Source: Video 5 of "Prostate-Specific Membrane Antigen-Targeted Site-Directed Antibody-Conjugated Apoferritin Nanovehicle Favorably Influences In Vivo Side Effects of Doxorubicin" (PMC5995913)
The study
The authors pack the fluorescent anti-cancer drug doxorubicin (DOX) inside the protein cage apoferritin (APODOX), attach mouse antibodies against prostate-specific membrane antigen (PSMA) to its surface (APODOX-anti-PSMA), and test it in cultured prostate cancer cells and in mice with tumours.

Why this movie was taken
It is one of two competition tests. Human prostate cancer LNCaP cells, which carry PSMA, are pretreated with free anti-PSMA antibody (10 µg/mL, 30 min, 37 °C) and then given APODOX-anti-PSMA (34 µM DOX stated for the uptake experiments). Companion movies show free DOX, APODOX, APODOX-anti-PSMA alone, and competition with anti-transferrin-receptor antibody. Single panel, holographic quantitative phase imaging: grey level is cell dry mass per area (pg/µm²), brighter meaning more. The red overlay is not explained in the captions; it is presumably DOX fluorescence. Printed clock 00:00 to 24:00, taken as h:min; 361 frames, so about 4 min apart. Scale bar 50 µm.

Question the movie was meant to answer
When free anti-PSMA antibody is present, do the cells take up DOX from the targeted carrier, and does their shape change over 24 h, and when?

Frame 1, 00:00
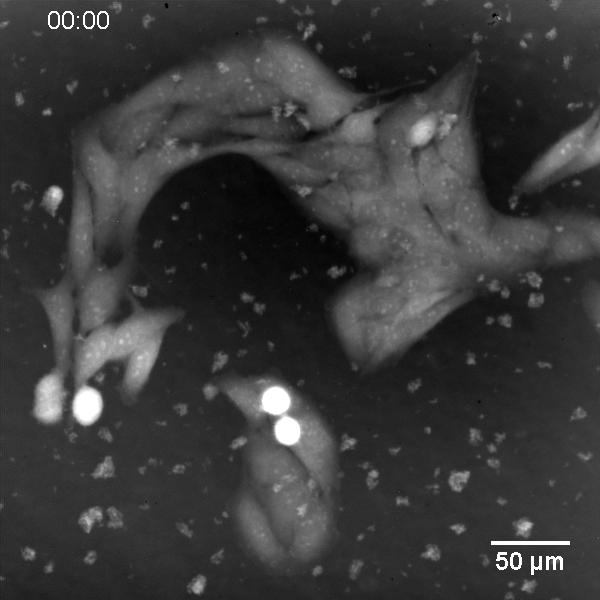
LNCaP cells carry PSMA, a surface enzyme that other work shows is internalised through clathrin-coated pits, faster once antibody binds. The targeted carrier should use this route: its antibody docks on PSMA, the cage enters endosomes, and acidity there loosens the ferritin shell so that DOX escapes to the nucleus, where it intercalates into DNA and poisons topoisomerase II. Here free antibody has already occupied, and perhaps partly internalised, the PSMA, so the movie probes whether blocking that door spares the cells. Apoferritin may still enter through the transferrin receptor, and leaked DOX can cross membranes unaided, so blockade need not be complete.

At the start the cells look healthy and adherent. Most lie flat in a cohesive, multicellular sheet with tapered, spindle-like ends, and small dense spots inside them are probably nucleoli, with some vesicles or lipid droplets. A few cells are rounded and concentrate their dry mass; the two touching spheres on the lower island could be newly divided daughters, but one frame cannot separate mitosis from loosely attached or dying cells. No DOX signal is visible in any cell. Irregular clumps litter the cell-free substrate, possibly aggregated protein or carrier, though their lack of DOX signal leaves their identity open.

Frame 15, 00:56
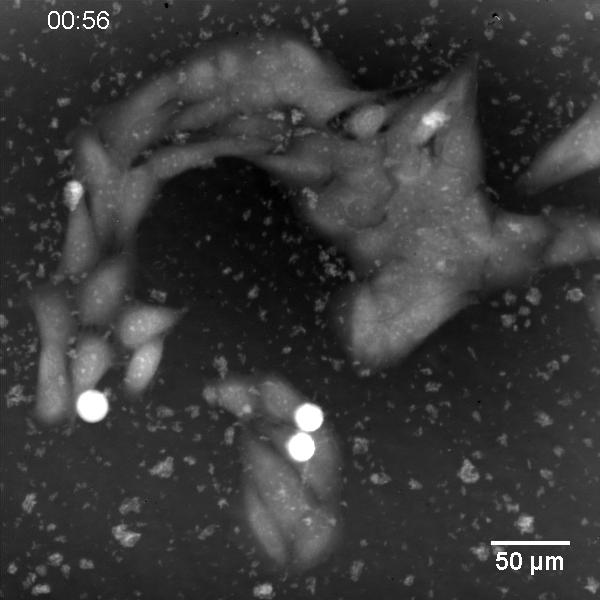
Within the first hour the cells adjust their shape and adhesion, but no DOX signal is visible in them. Uptake may be nil or below detection, so this does not yet show that the antibody block works. In the small group at the left, neighbours joined in an arch gradually draw in their tapered ends and become separate ovals with distinct, nucleolus-like dense spots. Actomyosin contraction and loosening adhesions probably drive this, perhaps after medium change or handling; DNA damage from DOX would usually take longer to reshape a cell.

The response is not uniform. Beside them, one compact cell flattens within about 30 min, spreading its dry mass, while its neighbour rounds fully and stays round. The paired spheres shift together along their island without respreading, which weakens the newborn-daughter idea without excluding it. The large sheet stays attached, though some cells thicken and their borders sharpen. Fine particles accumulate on the substrate, probably settling aggregates of protein or carrier.

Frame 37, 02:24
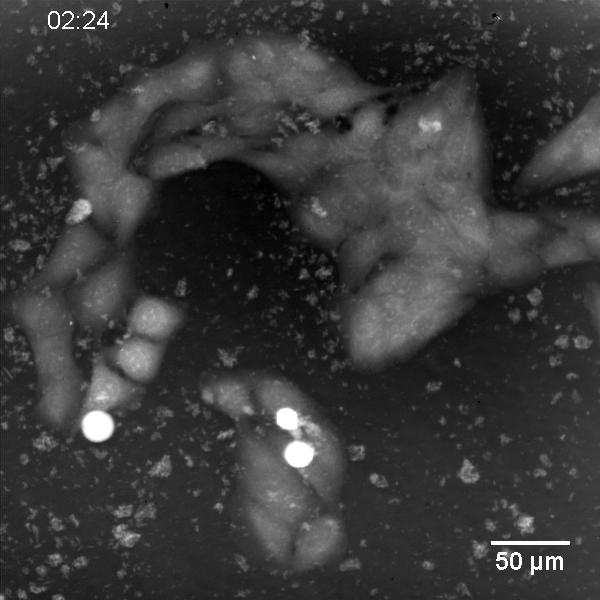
One cell is now dying, while most of its neighbours stay attached and keep remodelling. Between about 01:24 and 01:40 one of the paired spheres abruptly breaks into irregular lobes, which by 02:24 have shrunk to a smaller dense body with a little residue beside it. Retained dense mass suggests apoptotic blebbing and fragmentation rather than lysis, though no death marker confirms this. Its partner stays round, so newborn daughters now look unlikely. Because this cell was already round at the start and no DOX signal is visible, it was probably compromised beforehand.

In the left group, several cells flatten and broaden, reversing part of the early contraction and favouring a transient adhesion response over early toxicity. The two right-hand ovals instead lose their tapered ends and become compact, while the cell below them spreads a foot toward them. The isolated sphere remains round, long for a normal mitosis, so arrest or detachment is possible. The large sheet remains cohesive.

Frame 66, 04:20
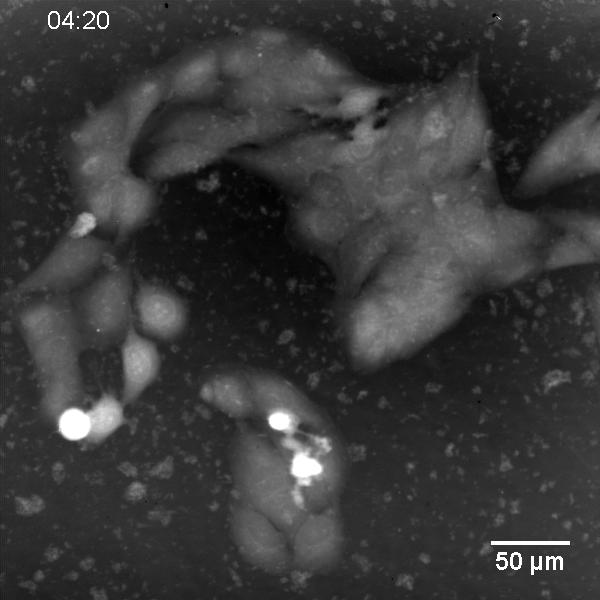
The second of the paired round cells now dies as its partner did: between 02:24 and 02:44 its smooth sphere breaks into lobes, then gathers into a dense, irregular body trailing debris over the living cells beneath. This again suggests apoptotic blebbing with condensed mass retained, rather than swelling and lysis. Both cells were already round at the start and no DOX signal is visible, so prior damage remains more likely than carrier toxicity. The isolated sphere stays intact.

In the left group, the lowest cell withdraws its spreading foot and compacts against that sphere, while the oval above re-extends tapered ends and the uppermost broadens around a clearer nucleus. Such opposite changes suggest local adhesion and traction, not a common toxic response. The main sheet stays cohesive and spreads at its right-hand junction.

The substrate clumps, which I described as accumulating, now become sparser, even far from cells, so dissolution or detachment probably explains more than uptake.

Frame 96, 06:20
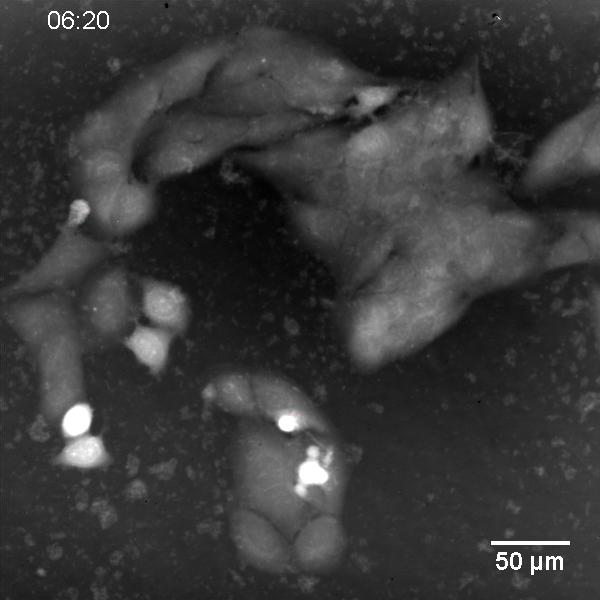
The isolated sphere, intact through 04:40, now undergoes a surface upheaval that reverses: its outline roughens at about 04:48, by 05:00 it carries a smaller lobe, still distinct at 05:20, and by 05:40 it has taken the lobe back and become one smooth, dense oval that persists. An unequal cytokinesis that fails, or blebbing as a long mitotic arrest ends, would explain a reversible lobe, but the saturated signal hides any chromosomes or furrow. Early apoptosis remains possible; unlike its two rounded predecessors, though, this cell does not break into pieces or shed debris.

The first faint DOX label appears now, but not clearly in any living cell: on a bright particle at the sheet's right edge from about 04:52 to 05:16, on the small dense body beside the upper arm, and on the dead remnant on the island. Drug or carrier probably sticks to dead material and aggregates first.

The sphere's living neighbour crawls around it, rounding up and then spreading a broad foot by 06:20. The oval above withdraws its lower tail and moves up against its partner, consistent with continuing adhesion remodelling. The main sheet stays cohesive, although a small gap opens at its right edge beside thread-like material, perhaps retraction fibres or trapped debris. Substrate clumps keep thinning.

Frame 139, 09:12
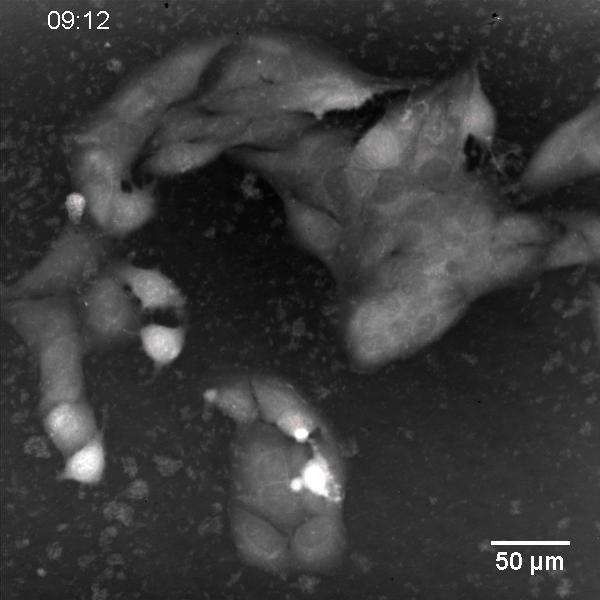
The isolated round cell proves to be alive: from about 06:48 it steadily loses its dense, rounded form, and by 08:16 it lies flatter against the column above, with nucleolus-like spots. Recovery without fragments favours mitotic exit with failed cytokinesis, or rounding followed by re-adhesion; neither chromosomes nor ploidy can be seen.

The first faint DOX signal associated with living cells now appears. From about 07:16 it lies in or over the island cell touching the small dense remnant, set slightly back from that remnant, and from about 07:20 it also flickers in the dense cell at the upper arm's tip, bordering the gap. The small dense body beside the arm stays labelled. Drug in endolysosomes and drug bound to dead material would both fit, and this alone cannot identify the entry route.

The main sheet loosens: the gap between the upper arm and the right-hand cells widens steadily, exposing roughly half as much substrate again as at 06:20, while bordering cells thicken. This suggests contraction against weakening junctions. The two left-group ovals also separate, the upper one stretching toward its neighbours. Motility could explain both, so toxicity remains unproven.

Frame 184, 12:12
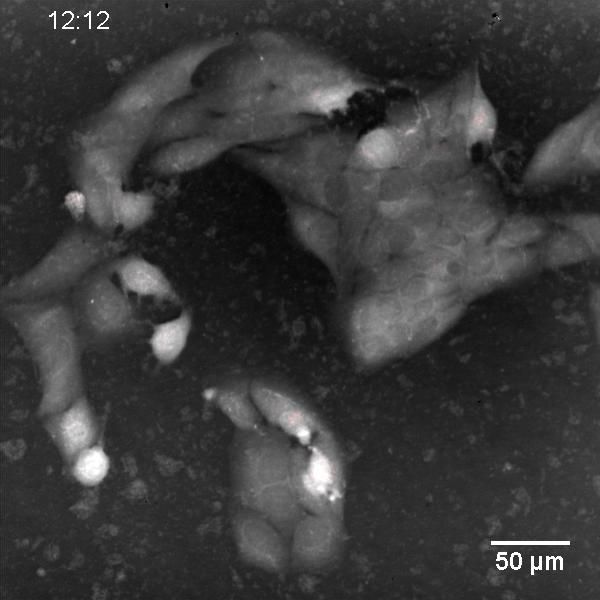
Doxorubicin is now detectably reaching several cells, so the antibody block slows or limits delivery at most; without the companion movies, its size cannot be judged. The faint signal in the island cell persists and by 12:12 lies within the cell body, set back from the dead remnant, favouring uptake over dead material. Similar weak patches are present in the arm-tip cell, the compact cell bordering the sheet's gap, the tapered cell at its upper right corner, both left-group ovals and the cell that re-flattened at the base of the left column. These are mostly compact, thick cells, so nuclear DOX, perinuclear endolysosomes, or simply more drug per area could explain the pattern; entry through unblocked PSMA, transferrin receptor or leakage remains possible.

The gap cell and the corner cell also contract. The gap cell draws into a dense oval and leaves a patch of very thin cytoplasm behind, yet the bare substrate of the gap hardly grows after about 09:56, and most of the sheet stays cohesive. The lowest left-hand cell retracts its corners and rounds up by 12:12, without clear signal, so mitosis or detachment fits as well as toxicity. The two ovals keep a thin link as the space between them opens. No new cell fragments appear.

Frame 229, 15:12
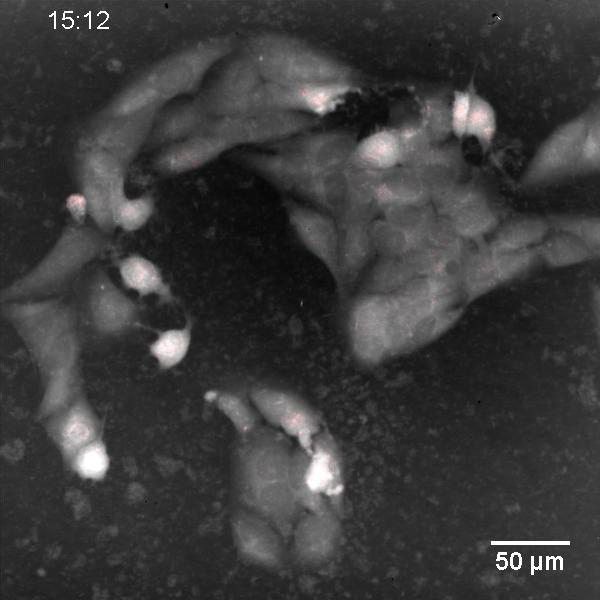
DOX accumulation broadens and begins to coincide with cell retraction, mainly at exposed edges. Signal strengthens several-fold in the compact gap cell and the upper-right corner cell, and rises too in the island cell, the upper arm's tip and both left-group ovals; scattered spots of the still cohesive sheet now become labelled as well. Slow endosomal uptake and release fit, but the small dense body beside the arm is also labelled, so some drug may bind debris, and thick cells show it more readily.

The sharpest change comes between 14:40 and 15:12: beside the tapered corner cell, flat cytoplasm collapses into a dense slab separated by a cleft, leaving a thin retraction fibre at the old tip. A neighbour contracting after adhesion loss is likelier than division, though the cleft alone cannot decide. The two ovals also round up on thin tethers.

The lowest left cell stays compact without dividing, which makes normal mitosis less likely. DOX-induced stress is now plausible, but contraction itself could concentrate signal; the entry route remains unresolved.

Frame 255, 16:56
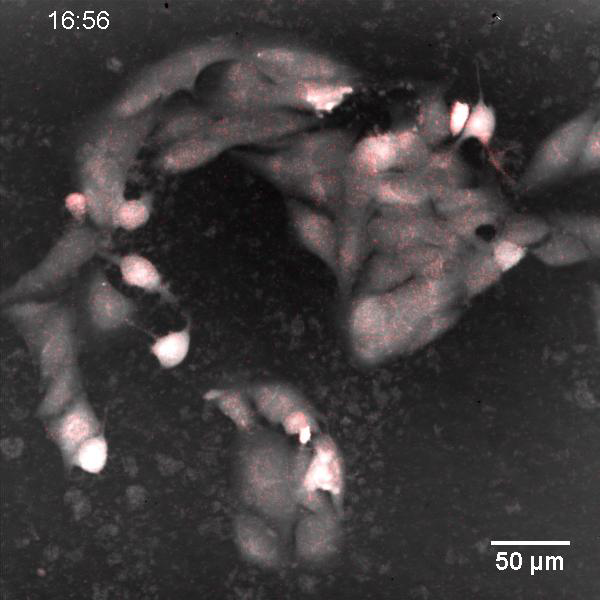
The sheet's junctions now fail at a second site, this time inside a region that had stayed cohesive. A small hole opens near its right-hand junction by about 16:04 and slowly enlarges; then, between 16:40 and 16:56, a cell beside it abruptly contracts into a dense, compact body. This suggests that weakened adhesion gives way under actomyosin tension, with DOX stress a plausible cause. Early apoptosis is possible, but no fragments appear.

The slab beside the corner cell condenses into a smooth oval within about 15 min and stays separate behind a wider cleft, so it now looks like a retracted, perhaps dying, neighbour. On the island, a strongly labelled round body sits beside a compact dense remnant, possibly condensing cell material.

DOX signal jumps in nearly all cells between 15:28 and 15:48, then plateaus; such synchrony suggests a detection or display change more than sudden uptake. Labelled fibres near the corner cell show that debris binds drug too.

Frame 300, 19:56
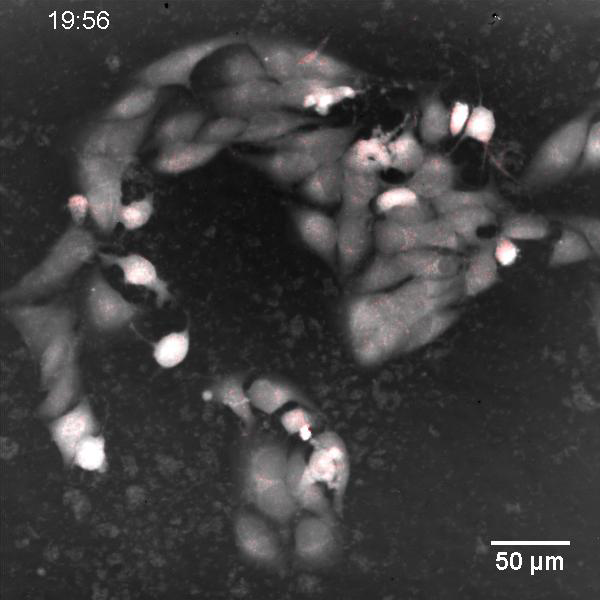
Junction failure now spreads through the interior of the sheet, as individual cells contract or begin to break down. Below the compact gap cell a narrow slit, present from about 17:08, opens into a second hole by about 17:48 and slowly widens. That cell turns ragged and granular from about the same time, with strands of material lengthening at its free edge, probably apoptotic blebbing or degeneration. Across the hole, a flat cell collapses between 18:56 and 19:28 into a dense, DOX-positive crescent. Lost anchorage under actomyosin tension, early apoptosis, or both could drive this.

The cell that contracted at the right-hand hole shrinks further by 17:28 and never respreads, making death likelier. On the island, clefts isolate the labelled round body and the cell with the remnant becomes irregular. Along the upper arm, cells thicken into distinct ovals, suggesting widespread loosening.

DOX signal drops almost everywhere at 17:24–17:28, so the earlier jump and plateau were mostly a detection change. After the drop, cells of similar thickness still read about one and a half to three times their level just before the jump, so drug accumulation probably continued underneath. Signal then creeps up, most visibly in condensed cells and fibres, which supports DOX stress without proving it or identifying its entry route.

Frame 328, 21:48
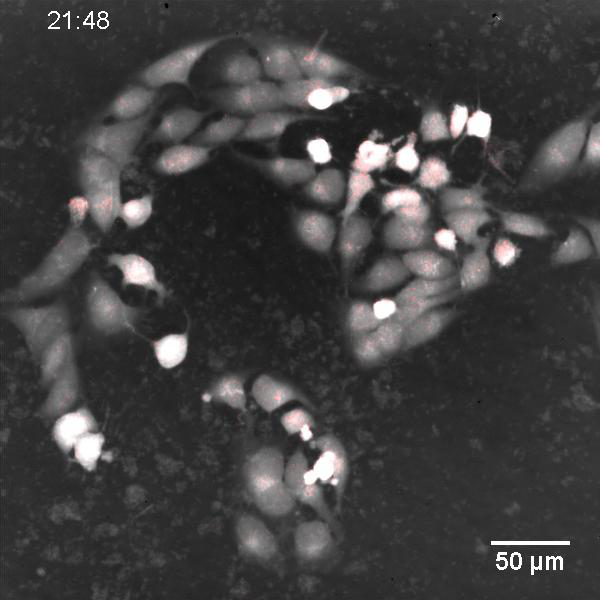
Cell death now accelerates through the sheet, one cell at a time. By 20:16 the ragged gap cell's neighbour has condensed into a dense sphere. By 20:32 a flat cell beneath the upper arm has done the same, so the gap extends under the arm. By 20:44 a DOX-positive cell beside that sphere has rounded, by 20:56 a central cell has condensed, and one in the still-flat lower lobe follows at about 21:36. Such rapid, asynchronous collapse into dense, compact bodies fits apoptosis: slow damage probably crosses a mitochondrial threshold in each cell, then caspases activate ROCK-driven contraction. No death marker confirms this, and saturated signal prevents a mass balance.

The ragged cell and the island cell with the remnant shrink into lobed, dense bodies. The two cells at the base of the left column, including the one that had re-flattened after its long rounding, turn dense and knobbly, strengthening the case for death over simple retraction. Surviving sheet cells narrow into separated ovals.

DOX is weakly detectable in many survivors, but saturated dry mass may hide it in condensed cells. Drug toxicity is now the likeliest cause, despite the antibody, though its entry route remains unknown.

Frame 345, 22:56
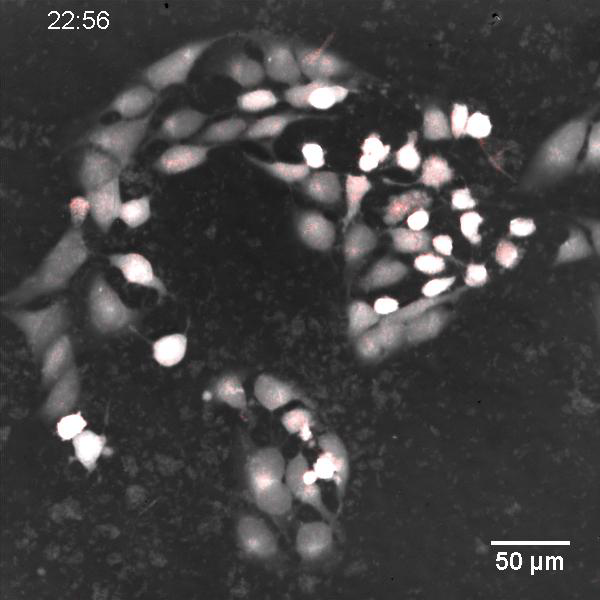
Death now sweeps through the sheet's right-hand junction in a cluster. Three neighbours, flat or only slightly thickened at 21:48, are dense compact bodies by 22:00; a lower-lobe cell and one in the upper arm follow by about 22:24. Later, a flat cell by the right-hand hole and the spindle cell bridging toward the far-right cells collapse too, breaking that bridge. At the base of the left column, the cell that once re-flattened shrinks to a small dense body by 22:36, but the rest of that column, most of the island and the far-right cells change little. Local loss of adhesion, signals from dying neighbours or a similar drug burden may help set the timing. The persistently dense bodies still favour caspase-driven apoptotic contraction.

The DOX-positive crescent takes a different course: from about 22:20 it loses its dense, smooth form, and by 22:56 it is granular with much less dry mass but still labelled. This suggests secondary necrosis: its membrane probably fails and soluble protein leaks out, while drug stays bound to DNA or other remnants. That makes death more likely than simple retraction for this cell. DOX's entry route remains unresolved.

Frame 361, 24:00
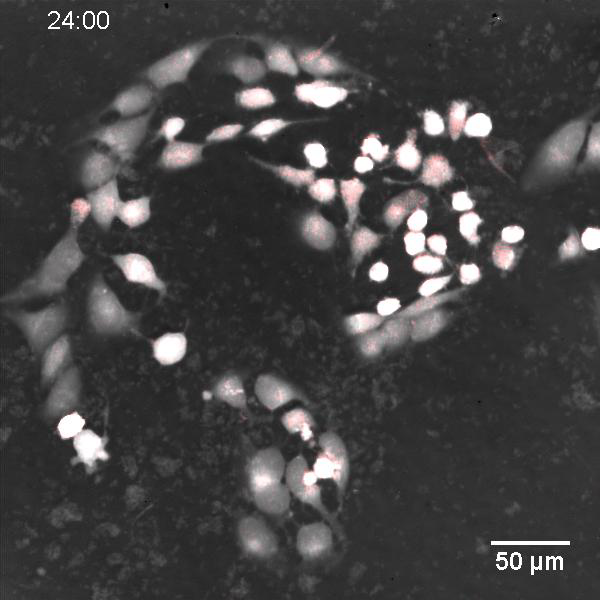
Death continues one cell at a time and now spreads beyond the junction, so a local trigger alone cannot explain it. In the lower lobe a flat cell collapses to a small sphere between 22:56 and 23:16, and its neighbour condenses by 23:40. The last pale cell at the upper-right corner compacts over the same period, while a far-right cell is already dense by 23:16. Along the upper arm's inner edge, cells shrink into dense bodies or thin spindles, but its outer edge, the upper far-right pair and much of the island and left column stay spread. Differences in drug burden or apoptotic threshold probably explain this patchiness.

The former crescent becomes smoother without regaining mass and remains DOX-positive, consistent with a necrotic remnant.

By 24 h, free antibody has prevented neither detectable DOX accumulation nor extensive shape change: the first gap widened between about 6 and 10 h, single cells retracted from around 12 h, and most collapse came after 20 h. Any partial protection, and the entry route, can only be judged against the companion movies.

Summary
LNCaP cells carry PSMA, which other work shows they internalise through clathrin-coated pits into endosomes (PMC3686812). A targeted cage taken up this way should release DOX in acidic compartments, and DOX then damages DNA. Here free antibody was meant to occupy PSMA first.

During the first hours the cells remodelled reversibly without visible DOX, and two cells already round at the start broke up (about 01:36 and 02:36–02:44), probably from prior damage. Faint label appeared first on a particle, a small dense body and a dead remnant at about 05:00, then in or over an island cell and the arm-tip cell at about 07:20. It was detectable in several compact cells by 12:12 and broadened by 15:12. The sheet's first gap widened mainly between 06:20 and 10:00, single cells contracted from around 12 h, and holes opened inside the sheet by about 16:04 and 17:48. After 20 h, cells across the sheet collapsed one by one into dense bodies, which suggests apoptosis. By 24:00 the sheet's centre consists largely of separated, condensed cells, while parts of the upper arm, left column and island remain spread.

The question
Largely answered for this field. Cells do accumulate DOX despite free antibody, slowly and weakly: no signal at 04:20, faint patches at 12:12, broader labelling at 19:56. This assumes the overlay is DOX; a jump at 15:32–15:48, reversed at 17:28, was probably a detection change, and debris is labelled too. Shape change is clear: reversible remodelling early, local retraction from about 6–12 h, and collapse mostly after 20 h. No untreated control exists among the movies.

The companion movies hint at delay, not blockade. With the targeted carrier alone, condensed cells rose mainly between about 14 and 19 h and then levelled off; here they were still rising at 24 h. Cells of matched thickness carried similar label at 15:12, but two to four times less here at 22:00. Each condition is one field with a different cell density, and the overlay seems uncalibrated between movies: the anti-transferrin-receptor movie is brighter than carrier alone throughout, and the APODOX movie has its own late jump. Partial protection is therefore plausible but unproven, and the entry route unresolved.

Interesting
First, death is patchy: the junction's cells collapse in clusters while cells at the outer arm and the upper far-right pair stay spread. Drug burden, apoptotic threshold or lost neighbour contact could explain this. The pattern is clear, its cause a guess. In LNCaP cells given DOX, other quantitative-phase work annotated both apoptotic and lytic deaths (PMC6994697), so per-cell DOX tracking with caspase and propidium iodide reporters is needed.

Second, one isolated cell stayed round for hours, became briefly two-lobed at about 05:00–05:20, reflattened from about 06:48, and condensed after 20 h. Failed cytokinesis could leave a polyploid cell; rounding followed by re-adhesion fits too. I have low confidence; histone and tubulin reporters would decide.

Third, the DOX-positive crescent lost dry mass between about 22:20 and 22:56 but kept its label. Secondary necrosis could leak protein while DNA-bound drug stays. I am moderately confident of necrosis; propidium iodide imaging would test it.

Fourth, the substrate clumps, which increased for about three hours and then thinned, also occur in the apoferritin companion movies but hardly in the free-DOX movie. They are probably protein or carrier aggregates, which could make the effective carrier dose uncertain.

